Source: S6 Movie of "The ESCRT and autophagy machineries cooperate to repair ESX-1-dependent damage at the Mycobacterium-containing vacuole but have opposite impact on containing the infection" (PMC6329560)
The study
The authors use the social amoeba Dictyostelium discoideum to study how cells respond to damaged membranes, both during infection with Mycobacterium marinum and after sterile chemical damage. They follow two cytosolic machineries, ESCRT and autophagy.

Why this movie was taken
It is one of the sterile damage experiments, with no bacteria. Living cells carry both markers, so the two can be compared in the same cell. Green is GFP-Atg8, the main autophagy marker. Red is RFP-Vps32, a subunit of ESCRT-III that can polymerise on membranes. The cells are treated with LLOMe (Leu-Leu-O-Me), which disrupts lysosomes; it was added once imaging had started. Lysosomes have no marker of their own in the labelled channels. Single panel with both colours merged, from a spinning disc confocal microscope. The printed clock (h:min:s) runs from -00:02:30 to 00:30:00; zero is presumably LLOMe addition, and frames appear to be about 30 s apart (inferred). Scale bar 10 µm.

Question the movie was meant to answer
Do the distributions of Vps32 and Atg8 change after LLOMe is added, and if so when, where and in what form for each?

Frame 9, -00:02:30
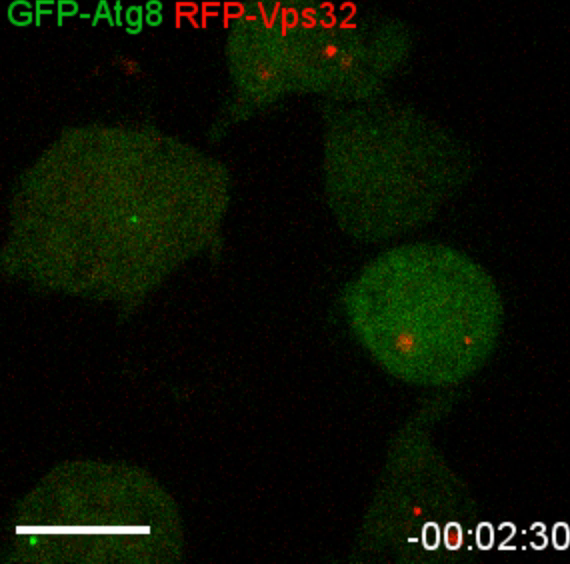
These Dictyostelium amoebae are at rest before lysosome damage, holding most of their two membrane-handling machineries in reserve. Dictyostelium feeds by constant endocytosis, so its cytoplasm is packed with acidic, protease-rich lysosomes whose membranes must stay sealed. From other work, ESCRT-III subunits such as Vps32 circulate as soluble monomers and polymerise on membranes to bud, cut or close them, for example in multivesicular endosomes. Atg8 is cytosolic until it is conjugated to lipid, on growing autophagosomes among other membranes. LLOMe accumulates in lysosomes, where it is converted into membrane-disrupting polymers, so it will test whether injury recruits either protein, and in what order.

For now, GFP-Atg8 fills the cytosol diffusely, at levels that differ between cells, probably through unequal expression. Only a rare small punctum appears, clearest in the two cells on the left, consistent with low basal autophagy. RFP-Vps32 already forms a few spots in several cells, including one patch over 1 µm wide in the rounded cell. These could be endosomes at work, or fusion protein that has aggregated or collected in degradative compartments. They carry no obvious Atg8 enrichment, so any damage response must be judged against these pre-existing spots.

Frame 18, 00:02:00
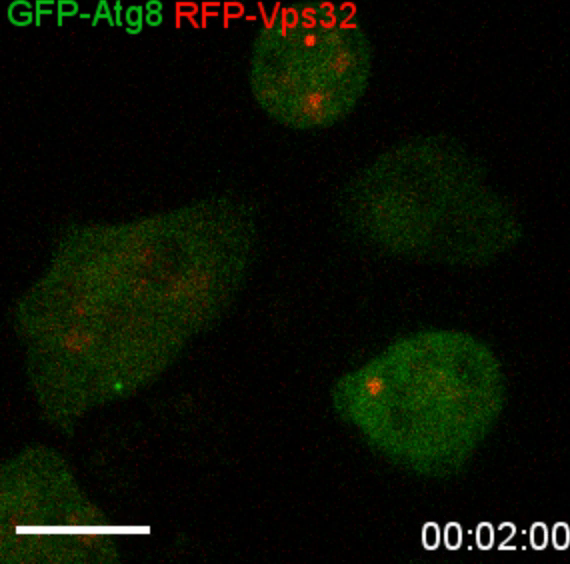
Within two minutes of presumed LLOMe addition, Vps32 is starting to gather on internal compartments, while Atg8 shows no clear response. The large left cell, which had almost no Vps32 spots at rest, develops a faint patch by 00:00:30 and now holds several hazy ones. The top cell and the lower-left cell also gain patches. These are dimmer and broader than the old compact spots, as expected if short ESCRT-III assemblies are scattered over injured lysosomes, though no lysosomal marker confirms this. The brightest cell is weaker evidence, since it kept its large spot and already showed a faint second patch before zero.

Atg8 puncta come and go at a similar rate before and after zero. The top cell had several at -00:01:00, one beside a Vps32 spot, so basal Atg8 activity is livelier than I first suggested. Early ESCRT recruitment fits mammalian work, where ESCRT reaches LLOMe-damaged lysosomes within minutes and can help reseal them.

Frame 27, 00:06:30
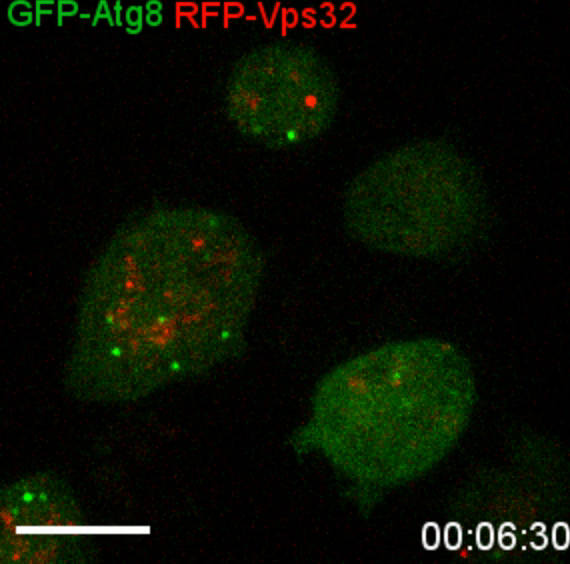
Vps32 recruitment has now become a clear damage response, and Atg8 is probably beginning to follow. In the large left cell, the hazy Vps32 patches brighten from about 00:03:00, growing from roughly 2% of its section at 00:02:00 to 8% by 00:05:30, and by 00:06:30 they have become many dots and short, irregular clusters through the cell interior. This fits ESCRT-III continuing to assemble on many injured lysosomes, perhaps as damage spreads or repair persists. The brightest cell gains only small, faint Vps32 patches; its old large spot is weaker now, perhaps because it left focus.

The cells also pause: between about 00:02:30 and 00:06:00 they draw in their protrusions, take on smooth, rounded outlines and hardly move. Injury probably disturbs the cytoskeleton that drives crawling, though adding the solution might do the same.

Atg8 puncta appear in the left cell mostly after 00:05:30, reaching about five, and brighten in the lower-left cell. The top cell's increase is less telling given its basal activity, and the faint right cell's puncta have come and gone. Most Atg8 dots lie apart from Vps32, though a few touch it, as in the brightest cell. They could be new autophagosomes or Atg8 on small damaged compartments, and the two proteins are not simply coating the same membranes.

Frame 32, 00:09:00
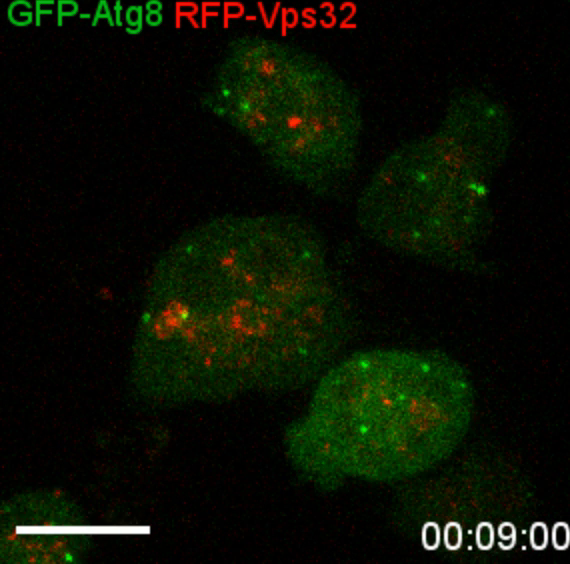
The Atg8 response is now spreading across the cells, while Vps32 gathers into larger groups in the large left cell. The faint right cell, almost without puncta at 00:06:30, gains several Atg8 dots by 00:07:30 and keeps a changing set through 00:09:00, alongside weak Vps32 patches. The brightest cell goes from about one Atg8 dot to five. This broadening strengthens the case for a response to damage that lags behind ESCRT.

In the left cell, Vps32 dots group into clusters up to about 3 µm across, some curving around darker centres. They probably mark several patches on the rims of swollen or clustered lysosomes rather than a continuous coat. Atg8 dots sit at the edges of some clusters, including one at 00:09:00, but across all cells only about one dot in eight lies at a Vps32 spot, no more than random placement would give. The two machineries are therefore not yet visibly meeting at the same compartments. The left cell's Atg8 count fluctuates without clear growth.

The brightest cell's large Vps32 spot returned at 00:07:00, so its weakening was probably loss of focus. The left cell stretches out again from 00:07:00 and the right cell spreads by 00:08:30, so the rounded pause was temporary and the cells are tolerating the damage.

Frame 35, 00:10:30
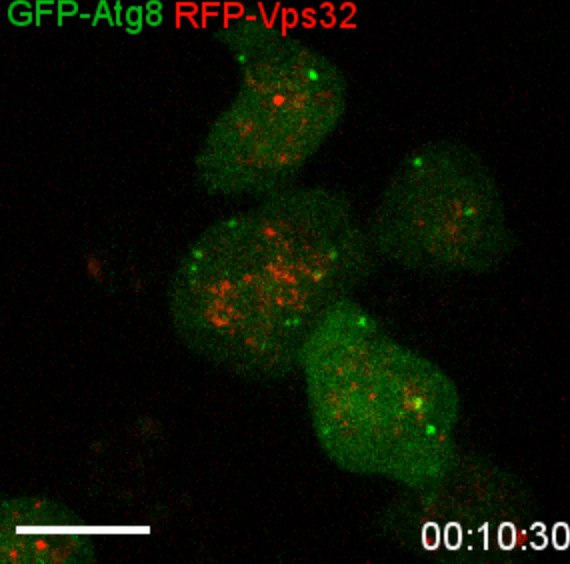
Vps32 remains assembled in the damaged cells while Atg8 comes and goes, and the two now meet more often without merging. In the large left cell, Vps32 clusters keep rearranging into dots, chains and arcs around darker centres about 1 to 2 µm across. This supports patches on the rims of vesicles, with ESCRT-III still present, or still being renewed, ten minutes after damage.

Atg8 nearly vanishes from this plane of the left cell at 00:09:30. Two dots then touch Vps32 clusters at 00:10:00, and by 00:10:30 there are about seven, mostly peripheral and separate. In the brightest cell, an Atg8 spot stays with the same Vps32 cluster from 00:09:30 to 00:10:30, the best sign so far that both machineries can act at one compartment, perhaps one that resists repair. Yet the faint right cell peaks at about six Atg8 dots and falls to two, so numbers are not rising steadily; dots may be short-lived or leaving focus.

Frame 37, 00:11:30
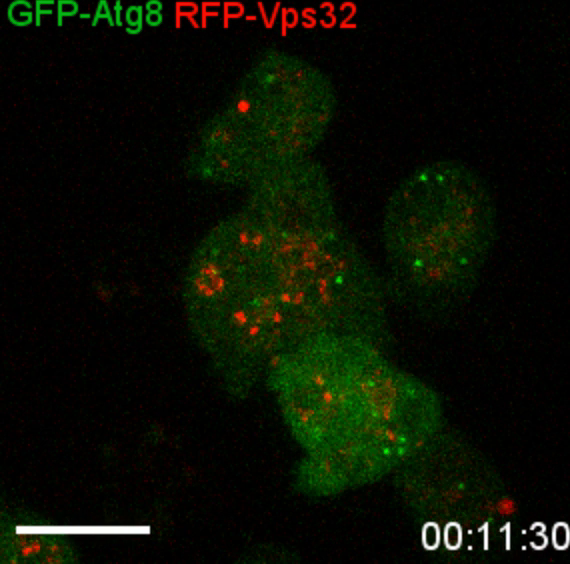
In the large left cell, ESCRT-III is probably now assembled at several separate sites around single injured lysosomes. At 00:11:30 its Vps32 forms a broken ring of dots about 2 µm across near the cell edge, the clearest support yet for rim patches, while nearby dots look brighter and more discrete. The patches may be growing or fusing, or the ring may simply have turned into focus; a tight cluster of small vesicles could also look like this.

Atg8 remains mobile and mostly separate. The left cell shows several dots at 00:11:00 but one clear dot at 00:11:30, with only a faint trace on the ring. The brightest cell's Vps32 cluster loses its bright Atg8 spot by 00:11:00, so the shared compartment I highlighted was short-lived or left the plane. By 00:11:30 three Atg8 dots sit together beside a Vps32 spot, touching rather than coating it. The left cell pushes a broad protrusion toward the top cell, so motility survives the damage.

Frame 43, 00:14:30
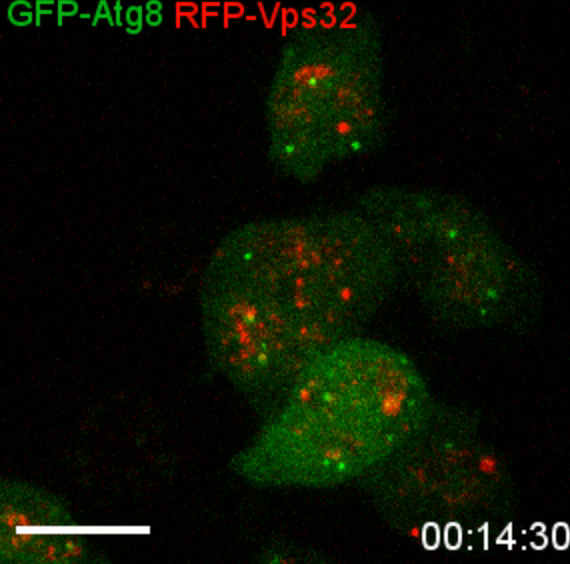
Damaged compartments are now carrying both machineries more often, with Atg8 still in small dots beside or on much larger Vps32 assemblies. In the large left cell, the Vps32 ring persists at 00:12:00, then shows as a few coarse dots at 00:12:30. This supports separate ESCRT-III patches on one rim, or a tight group of small vesicles. An Atg8 dot touches a neighbouring Vps32 cluster at 00:12:30. From 00:13:30 to 00:14:30, Atg8 is found at the edge of or overlapping the cluster on the cell's far-left side, though it may not be the same dot throughout.

The response also strengthens elsewhere. The top cell shows a Vps32 cluster at 00:12:00 and an arc about 3 µm long with an Atg8 dot against it at 00:14:30, while the brightest cell gains a dense Vps32 patch. There, overlap is hard to judge against the high cytosolic GFP-Atg8. Autophagy is probably engaging some compartments still undergoing repair, but most Atg8 dots remain separate and numbers still fluctuate. The top cell pulls away and the right cell spreads, so motility continues.

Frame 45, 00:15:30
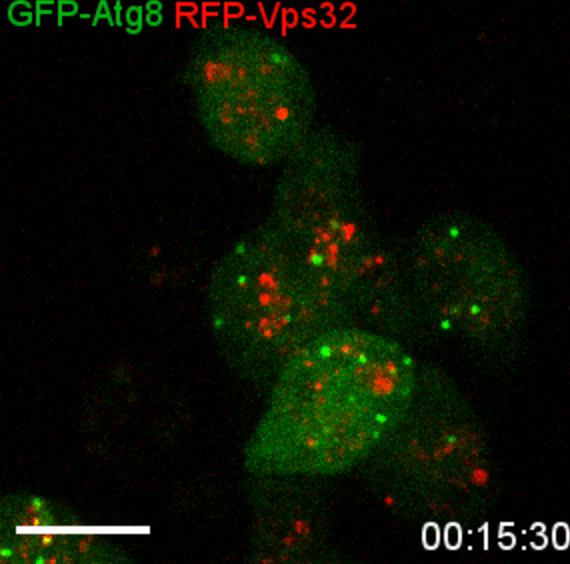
Vps32 assemblies in the large left cell are becoming coarser, while Atg8 appears more strongly in several cells but still as separate dots. The scattered, dim Vps32 spots of 00:14:30 give way by 00:15:30 to two groups of bright, chunky dots. ESCRT-III may be growing on each lysosome, or injured lysosomes may be gathering as the cell changes shape. A bright Atg8 dot now abuts one group, whereas the overlap on the far-left cluster, still present at 00:15:00, is reduced to a faint dot at its edge.

The lower-left cell gives the clearest sign of convergence: at 00:15:30 it has several Atg8 dots, at least one overlapping Vps32. The brightest cell also gains bright Atg8 dots, mostly away from its persistent Vps32 patch. The right cell jumps from about three Atg8 dots to eight, then back to three or four, so turnover or focus still governs the counts. In the top cell, the Atg8 dot beside the Vps32 arc is gone by 00:15:00, so that contact was brief or left the plane.

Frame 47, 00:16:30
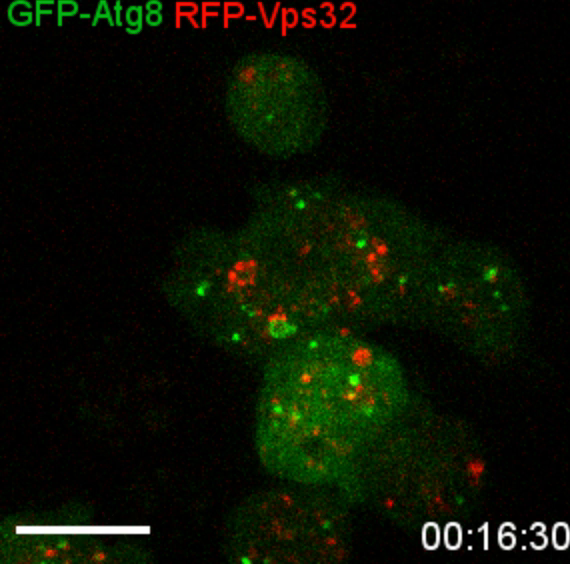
Atg8 now appears as a membrane-like ring rather than only dots, the best sign so far that autophagy proteins can line a whole compartment. At 00:16:30 the large left cell, near its border with the brightest cell, holds an Atg8 ring about 1.5 µm across with a darker centre and Vps32 capping one side. The two proteins occupy neighbouring parts of the structure, so ESCRT-III may be acting on a lysosome that autophagy is enclosing. Alternatively, Atg8 may be attached directly to the damaged membrane, as happens in mammalian cells. The ring was absent 30 s earlier, so it probably moved into focus, though rapid recruitment is possible.

Nearby, several Vps32 dots again outline a ring about 2 µm across without obvious Atg8, so ESCRT assembly need not coincide with Atg8 coating. Elsewhere, Atg8 remains mostly punctate, with brief overlaps in the brightest cell. The top cell's Vps32 fades as its cross-section shrinks, suggesting loss of focus rather than completed repair.

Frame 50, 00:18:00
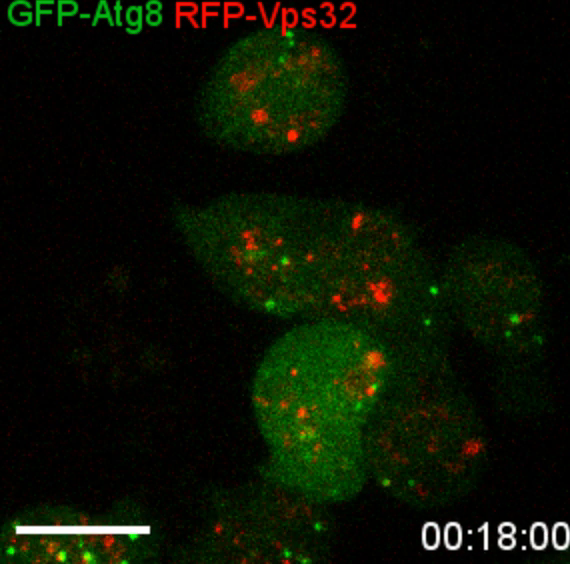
The Atg8-lined compartment in the large left cell lasts at least a minute with ESCRT-III still attached, so this is more than a chance crossing of two dots. Its Atg8 ring dims by 00:17:00 but keeps a Vps32 cap, and at 00:17:30 it is still about 1.5 µm across with Vps32 at one edge. By 00:18:00 only an Atg8 dot lies nearby. The compartment may have left focus, shed its Atg8 or, if it was an autophagosome, matured. A hazy Atg8 patch also appears among the Vps32 dots deeper in this cell, possibly a second such compartment.

ESCRT-III stays assembled elsewhere, gathering into a dense cluster about 2 µm wide in the left cell and dotting the rim of a darker centre in the brightest cell. The top cell's Vps32 patches return as its cross-section widens, supporting loss of focus earlier. The lower-left cell shows many Atg8 dots, some overlapping Vps32, but more of it is now in view.

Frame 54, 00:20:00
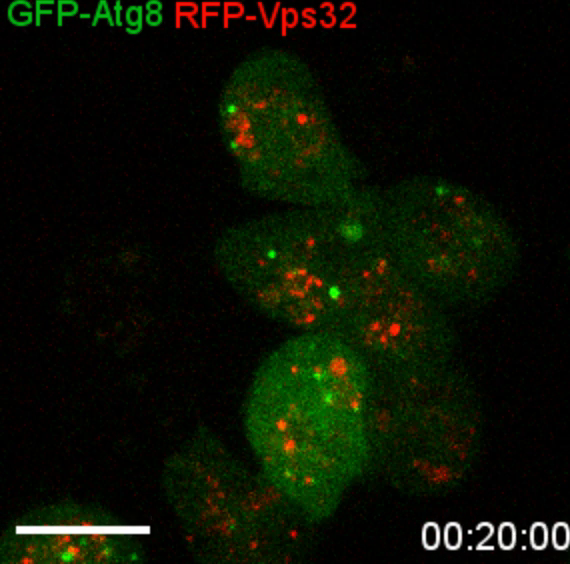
Autophagy is now engaging compartment-sized structures repeatedly and in more than one cell, so the Atg8 ring at 00:16:30 was not an isolated case. The large left cell shows a small Atg8 ring beside its Vps32 cluster at 00:18:30, then one about 2 µm across near its upper edge at 00:19:30, with faint Vps32 dots on or within it. At 00:19:30 the right cell also carries two Atg8 patches, each 1.5 to 2 µm wide and mixed with Vps32. These probably mark damaged lysosomes being enclosed, or receiving Atg8 directly on their membranes; this resolution cannot separate the two.

By 00:20:00 the left cell has a hazy Atg8 disc with no clear Vps32. It could be the same ring cut near its top, after ESCRT-III has left, but it lies about 4 µm away, so its identity is uncertain. Many Vps32 clusters still lack Atg8, and two Atg8 dots merely flank the top cell's cluster. ESCRT-III therefore persists alongside autophagy rather than being replaced by it.

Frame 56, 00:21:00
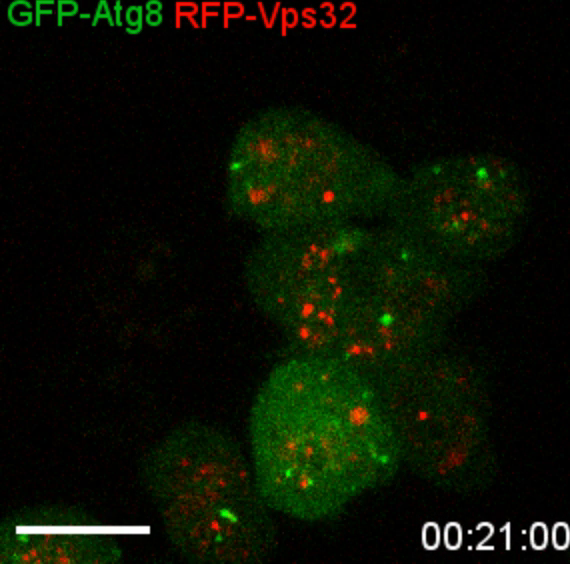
Atg8-positive membrane in the large left cell is still engaging a whole compartment, probably with ESCRT-III nearby. The hazy Atg8 disc seen at 00:20:00 fades by 00:20:30, when faint Vps32 shows within it, then remains as a patch about 2 µm wide at 00:21:00 with a weak Vps32 trace. If this is the same compartment, I was too quick to suggest that ESCRT-III had left it; a tilted or shifting section could hide either protein.

In the dim cell beside the brightest one, small Atg8 dots at 00:20:30 are followed by a short, bright Atg8 bar about 1.3 µm long next to Vps32 dots. It could be a growing autophagosome membrane seen edge-on, or neighbouring dots that have aligned.

Elsewhere contacts stay brief: two Atg8 dots flank the left cell's Vps32 cluster at 00:20:30 but not at 00:21:00, when Vps32 forms a partial ring and chain largely free of Atg8. The top cell's compact Vps32 spot stays Atg8-free throughout.

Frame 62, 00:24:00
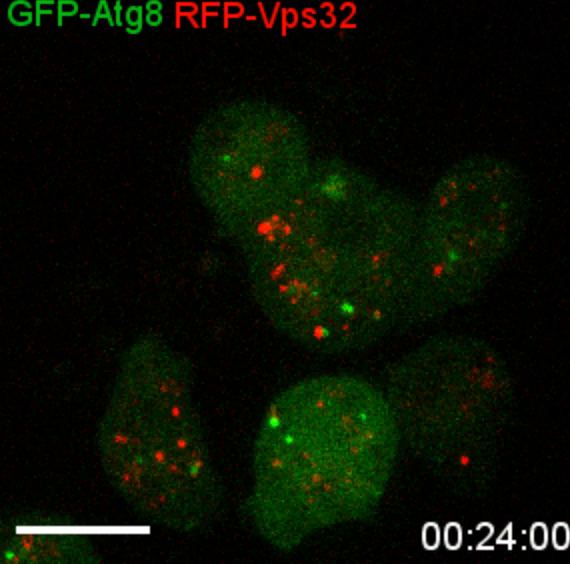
Autophagy and ESCRT-III now appear sorted onto neighbouring compartments in the large left cell, and each compartment keeps its own balance of the two for minutes. The Atg8 patch near the top cell probably persists through the whole interval, compact at 00:21:30, ring-like and almost 2 µm across at 00:23:00, and hazy at 00:24:00, with only scattered Vps32 on it. Such persistence argues against a passing dot and fits a damaged lysosome that autophagy is enclosing or lining directly. Beside it, Vps32 dots outline a ring at 00:22:00 and pack into a bright cluster by 00:23:30. An Atg8 dot lies next to this cluster at 00:22:30 and 00:23:00 but never coats it, so injured lysosomes may differ in damage or stage of repair.

The right cell carries a similar mixed Atg8–Vps32 patch at 00:22:30 and 00:23:00. The dim cell's Atg8 bar is gone by 00:21:30, so its identity stays open. That cell crawls away from the brightest one, still motile.

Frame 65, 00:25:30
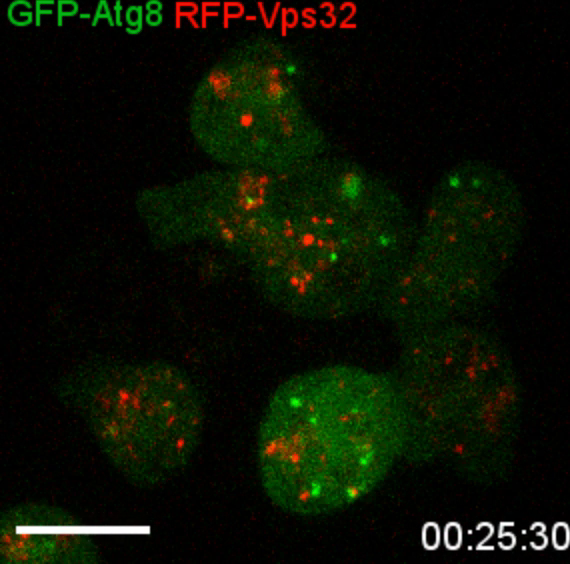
ESCRT-III is still assembled on compartment rims 25 minutes after presumed damage, so the injury response has not resolved. In the large left cell, the bright Vps32 cluster shifts and loosens, and by 00:25:30 Vps32 dots outline a compartment about 2.5 µm across, with one Atg8 dot on its edge. The neighbouring Atg8-rich compartment probably persists too. It is faint at 00:24:30, regains Atg8 with small dots alongside at 00:25:00, and is a compact patch with a little Vps32 at one end by 00:25:30. This supports compartments keeping different balances of the two proteins, though focus contributes.

A Vps32 spot at this cell's edge has only faint Atg8 at 00:24:30, a bright abutting Atg8 dot at 00:25:00, then a dim mixture. Atg8 may join ESCRT sites briefly.

The top cell gains two broad Vps32 patches, one ring-like, while its compact spot stays Atg8-free, perhaps a different, inert structure. The left cell extends a long protrusion, so motility persists.

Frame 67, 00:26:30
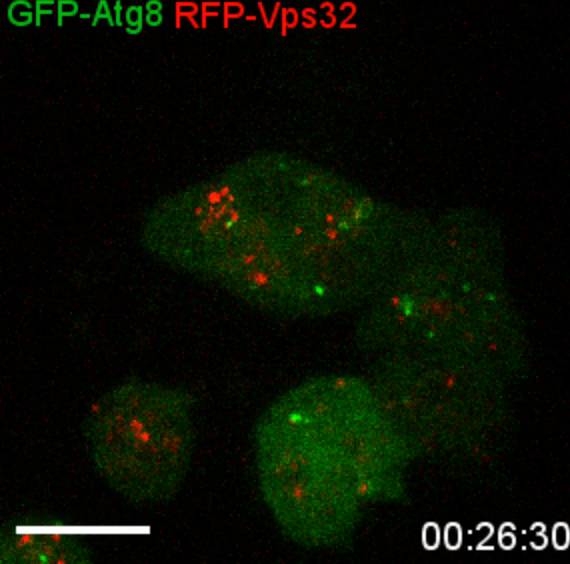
The large left cell keeps two neighbouring compartments in different states: one mainly ESCRT-III with a small Atg8 site, the other lined by Atg8 with some Vps32. The Vps32-rimmed compartment holds an Atg8 dot at its edge in all three time points, brightest and overlapping Vps32 at 00:26:00, then small again. If it is the same dot, my "brief" contacts were not the rule: autophagy can hold a foothold here for a minute without spreading round the rim. The Atg8-rich patch turns mixed at 00:26:00, then by 00:26:30 shows a faint ring about 1.5 µm across with Vps32 on one side, supporting Atg8 on or around a whole vesicle alongside ESCRT-III.

The right cell now has an Atg8 patch beside Vps32. The brightest cell drops from about six Atg8 dots to one clear one as its shape changes, so focus may explain the loss. The top cell blurs into haze and then disappears, probably by moving out of the plane; lysis cannot be excluded.

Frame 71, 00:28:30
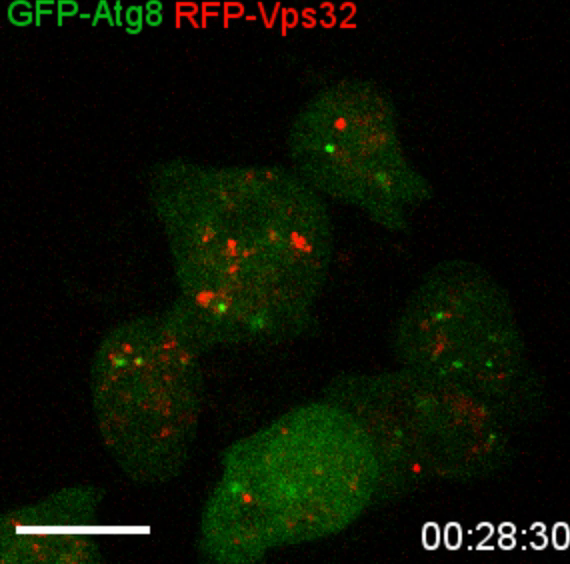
Autophagy can line a whole compartment without visible ESCRT-III nearby. Near the lower edge of the large left cell, a hazy Atg8 patch at 00:27:00 resolves into a ring about 1.3 µm across at 00:27:30. A fainter patch stays there through 00:28:30, with no clear Vps32 on it. It may be an autophagosome, or a lysosome that has lost or never recruited ESCRT-III.

The same cell's Vps32 clusters rearrange as it rounds up, and the rim seen at 00:26:30 is no longer recognisable by 00:27:00. At 00:28:00 one Vps32 spot overlaps bright Atg8, and a cluster below encloses weaker Atg8; by 00:28:30 one Atg8 dot sits beside chunky Vps32. Both machineries therefore still meet at some sites, while others carry mainly one.

The top cell returns at 00:27:30 with its compact Vps32 spot, so its disappearance was not lysis. It shows Atg8 dots by 00:28:00, one beside that spot without coating it. In the dim cell that crawled away from the brightest one, two Atg8 dots meet Vps32 at 00:28:30.

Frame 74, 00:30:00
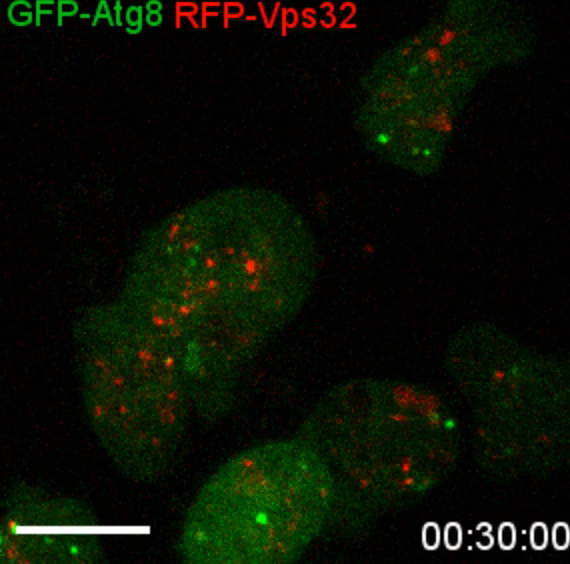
Thirty minutes after presumed damage, both machineries remain engaged, so the response has not resolved. In the large left cell, about five Atg8 dots at 00:29:00, two against a Vps32 cluster, fall to one bright dot at 00:29:30. By 00:30:00 only dim dots and a hazy Atg8 patch about 2 µm long remain, the patch without clear Vps32. Its Vps32 stays assembled as scattered dots. Another dim cell, the one still touching the brightest cell, keeps a broad Vps32 patch about 3 µm wide throughout, with a bright Atg8 dot at its edge at 00:30:00. In the top cell, Vps32 clusters and three Atg8 dots lie mostly apart as it crawls away, still motile.

Across the movie, Vps32 gathers within about two minutes and persists as dots, clusters and partial rims. Atg8 probably follows after five to seven minutes, first as fluctuating dots placed no closer to Vps32 than chance, then more often beside it, and from 00:16:30 also as rings or patches. The order suggests early ESCRT repair, with autophagy joining at some compartments, but movement through the focal plane and the missing lysosomal marker leave repair and capture unproven.

